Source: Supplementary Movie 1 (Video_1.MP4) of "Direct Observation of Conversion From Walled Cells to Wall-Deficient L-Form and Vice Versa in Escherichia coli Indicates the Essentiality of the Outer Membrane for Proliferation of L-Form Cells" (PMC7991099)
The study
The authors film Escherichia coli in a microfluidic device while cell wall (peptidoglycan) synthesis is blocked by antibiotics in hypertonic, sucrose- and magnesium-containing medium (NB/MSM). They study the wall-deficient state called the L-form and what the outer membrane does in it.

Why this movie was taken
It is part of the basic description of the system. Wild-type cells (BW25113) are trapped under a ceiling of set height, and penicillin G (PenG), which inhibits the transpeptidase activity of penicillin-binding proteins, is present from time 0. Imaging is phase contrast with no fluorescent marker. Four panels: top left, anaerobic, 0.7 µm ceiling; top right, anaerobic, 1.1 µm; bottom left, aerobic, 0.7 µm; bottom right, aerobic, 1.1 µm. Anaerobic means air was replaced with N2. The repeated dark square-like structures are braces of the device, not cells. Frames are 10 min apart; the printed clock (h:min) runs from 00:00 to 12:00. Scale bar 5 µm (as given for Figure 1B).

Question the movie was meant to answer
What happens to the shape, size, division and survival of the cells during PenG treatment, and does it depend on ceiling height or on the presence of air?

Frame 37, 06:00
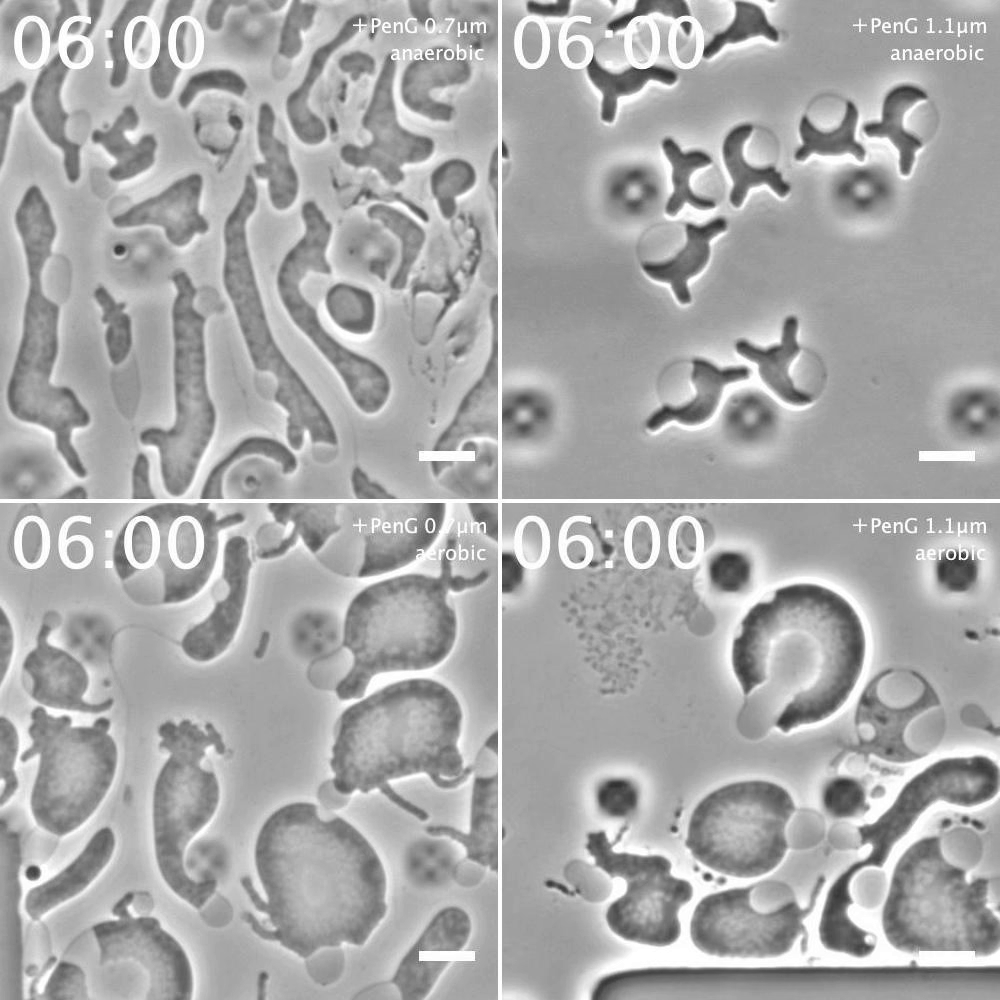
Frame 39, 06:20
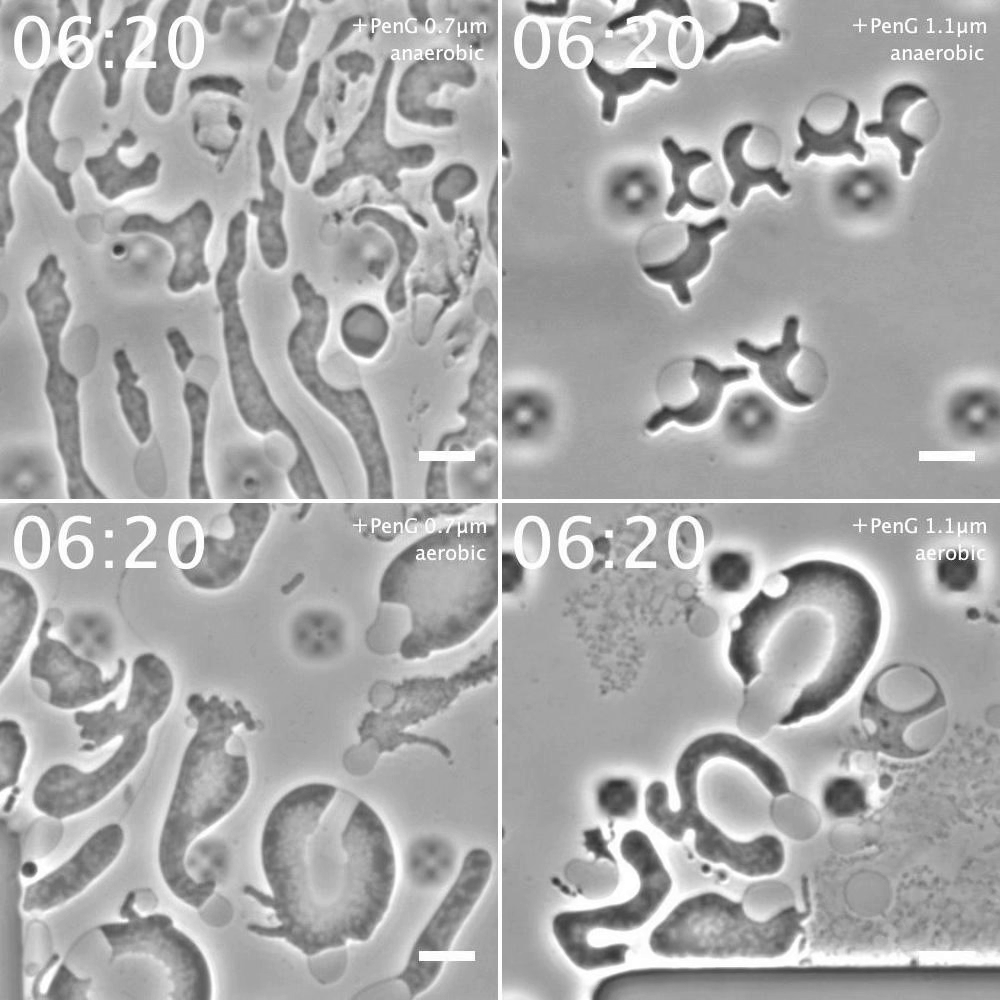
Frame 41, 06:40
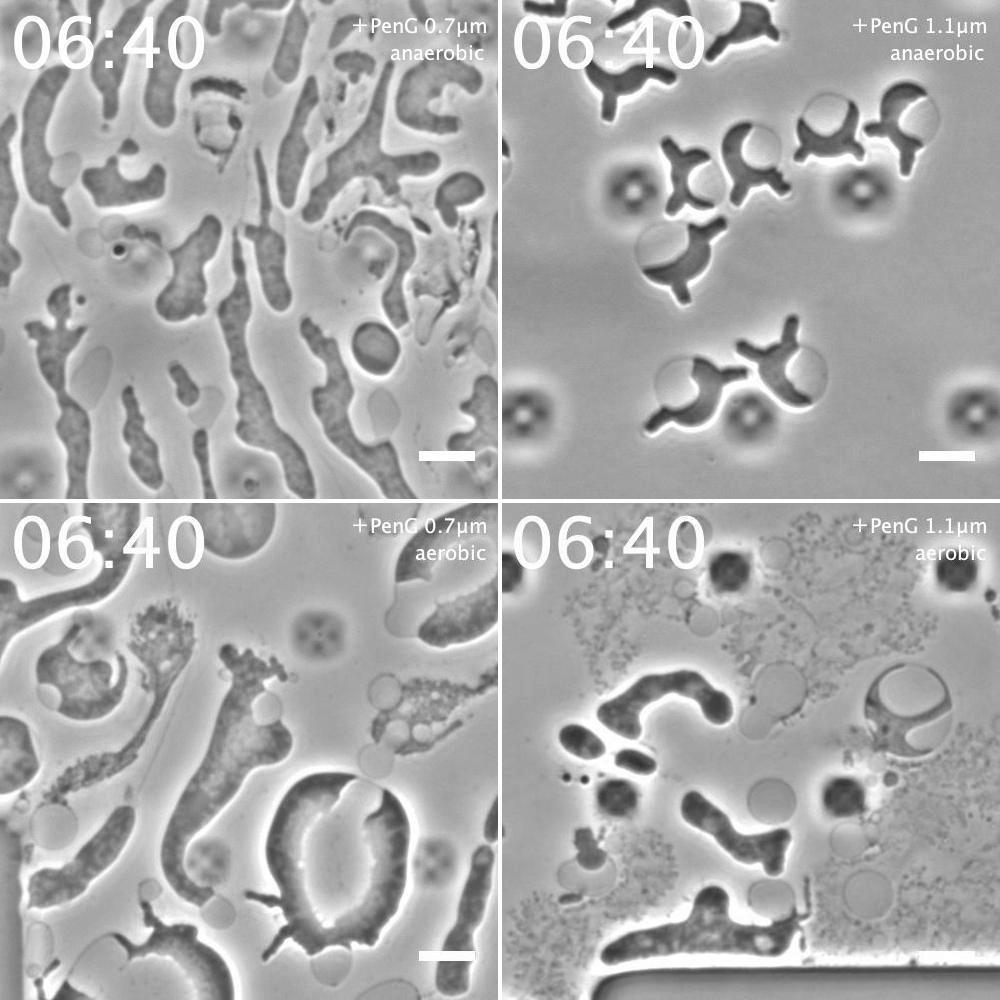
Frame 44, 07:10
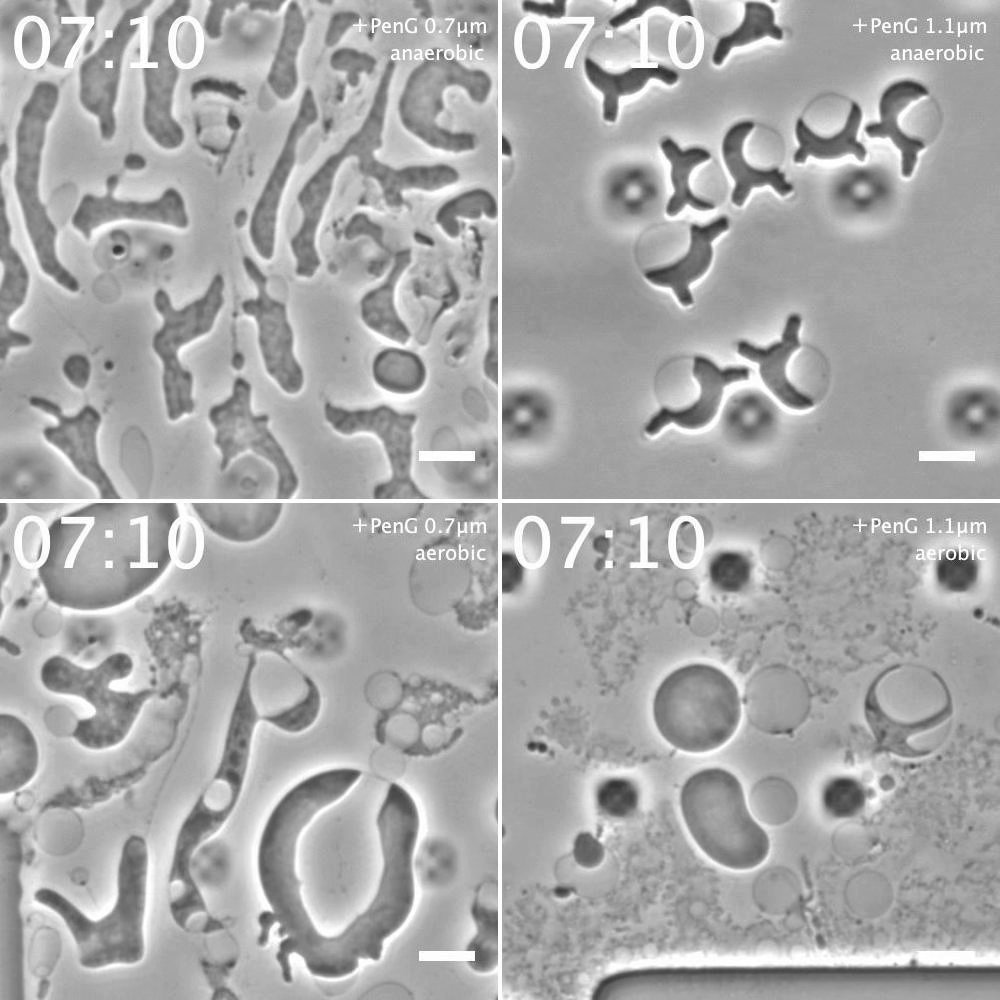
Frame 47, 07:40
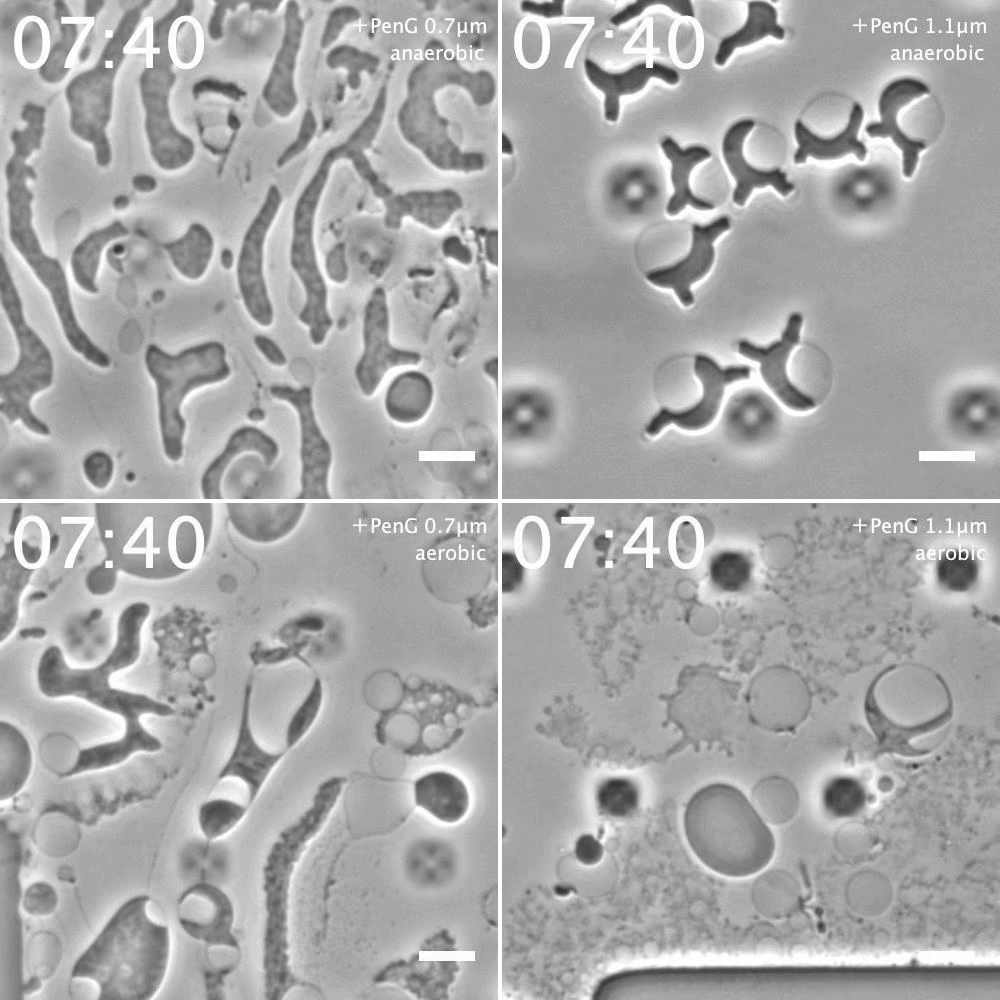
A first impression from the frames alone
Bleb-connected cavities form within about 10 min, and the surrounding cytoplasmic ring then breaks. Seen: pale channels run from the bleb into the body and end in rounded cavities. The 1.1 µm oval is only notched at 06:10, a ring at 06:20 and separate dense pieces at 06:30; the 0.7 µm keyhole ring breaks between 07:10 and 07:40. The blebs do not visibly empty into the cavities. Inference: surplus inner membrane folds inward as fluid crosses the outer membrane, and the thin ring then pinches like an unstable tube, giving fragmentation without a visible septum. Some pieces die soon after, so viable division is not shown.

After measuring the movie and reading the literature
Fluid pockets sometimes precede splitting in wall-less bacteria
In E. coli whose wall synthesis is blocked, a fluid pocket connected to a surface bleb left an open ring of cytoplasm in four of four selected cells, but only two of those rings broke into pieces, and why they broke was not tested.

When E. coli loses its wall under penicillin G, its two membranes no longer follow one another: the outer membrane bulges off as a pale bleb with fluid beneath. The question was whether this fluid also invades the body and cuts the cytoplasm. The decisive tests (membrane and periplasm markers, FtsZ depletion, fast imaging, fragment growth) cannot be run on these phase-contrast movies, so what follows is a sequence, not a cause.

The invasion is seen in all three named cells and in one anaerobic ring. Its timing varies. The 1.1 µm oval went from notch to ring in one 10 min frame; the largest cell's pocket grew from 05:30 to 06:20; in the 0.7 µm keyhole a central oval appeared before its channel, with a darker bridge between them at 06:10. The last order does not fit a tunnel growing from the bleb; a flat pocket that later joined it, or a vacuole, would fit. Blebs did not visibly empty, but were not measured.

Breakage is seen in two of these four rings. The oval's ring covered 60 µm² and its three pieces 62.6 µm² ten minutes later, then about 71 µm²; a thread tied the main two at 06:50. The keyhole's right arm was 2.36 µm wide at 07:10 and a 0.65 µm beaded thread at 07:20, beside a brace, with no gradual thinning before. The largest cell became scalloped and lysed, and the anaerobic ring stayed whole for at least 40 min. By eye, about one in nine cells of the aerobic 1.1 µm panel fragmented.

In other movies most Cef crescents and one ΔompA ring lasted for hours, while one cell in each finally separated. A ring therefore precedes breakage in some cells but does not ensure it. Death, drag or a brace are serious rivals. The oval's two large pieces died, so reproduction is not shown; inward folding and tube-like pinching remain inference.

The source covers much of this. Figure 1B prints the largest cell's cavity at 06:00; the text names a vast periplasmic space and random division, and reports cytoplasm splitting inside an intact outer membrane after drug removal. The ring-to-fragment step in penicillin-treated wild type was not found in the parts read. Listeria L-forms multiply by invagination and pearling, and spheroplasts enlarge their periplasm by unequal membrane growth. What is left as new is two cells and their timing: a new case of a known kind, of modest interest.

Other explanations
Not mutually exclusive.
1. Breakage is part of dying (about 35% as main cause). For: in the aerobic 1.1 µm panel cells contort, darken and lyse in the same hour; the largest cell goes from ring to debris; both large oval pieces die. Against: the oval's pieces keep sharp edges, round up and swell first; separation occurs in an anaerobic ΔompA cell.
2. Obstacle or flow breaks the ring (about 35% for the keyhole, 10% for the oval). For: the keyhole breaks beside a brace. Against: the oval's breaks are not at a brace, although its pieces move, so drag is possible.
3. FtsZ-driven division (about 10%). For: the source cites conflicting evidence. Against: irregular sites, several breaks in 10 min, PenG present; FtsZ-independent L-form division in later work by the group. Not tested here.
4. Vacuole that later opens to the periplasm (about 15%, mainly the keyhole). For: oval before channel; vacuoles in enlarged spheroplasts. Against: the oval and largest cell are open to the bleb when the cavity is first clear.
5. Phase shade-off (below 5% for mature cavities; real for the early pale centre). Against: sharp rims, loss of dark material.
6. Bleb empties into the cavity (about 5%): not seen by eye, areas not measured.

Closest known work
NEAREST, opened: PMC7991099 (source): same cavities read as enlarged periplasm, and cytoplasm splitting inside an intact outer membrane after drug removal. Left as new: two PenG wild-type rings breaking with drug present, and their timing.
PMC5123018 (opened, passages): Listeria L-forms multiply by invagination and pearling with membrane threads, attributed to surface-to-volume ratio, without FtsZ. Same kind of fragmentation; Gram-positive, no periplasmic pocket, viability shown there and not here.
PMC7264237 (opened, passages): Lelliottia spheroplasts with outer membrane outgrowing plasma membrane and a large periplasmic space; membrane folds inward on microinjection. No ring breakage in the passages.
PMC7582836 (opened, passages): review of spheroplast enlargement and vacuoles.
PMC11589767 (opened, passages): same group, FtsZ-independent division of E. coli L-forms.
PMC3368840, PMC9500057 (search openings only): intracellular vesicles in L-forms; endocytosis-like invagination.

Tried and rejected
Thresholding cavities directly: shade-off makes false holes and opens the outline, so it was kept only for thin rings and fragments. Radial arm widths: minima unreliable at channel and folds; medians and the right-arm sector used. Frame differences: no repeated or spliced frame near the events. Rejected: formation within 10 min as a rule (1 of 3), breakage as a rule (2 of 4), progressive thinning of the keyhole arm, and death of every fragment (small ones were not followed). Video 5 high Mg rejected as a repeat.

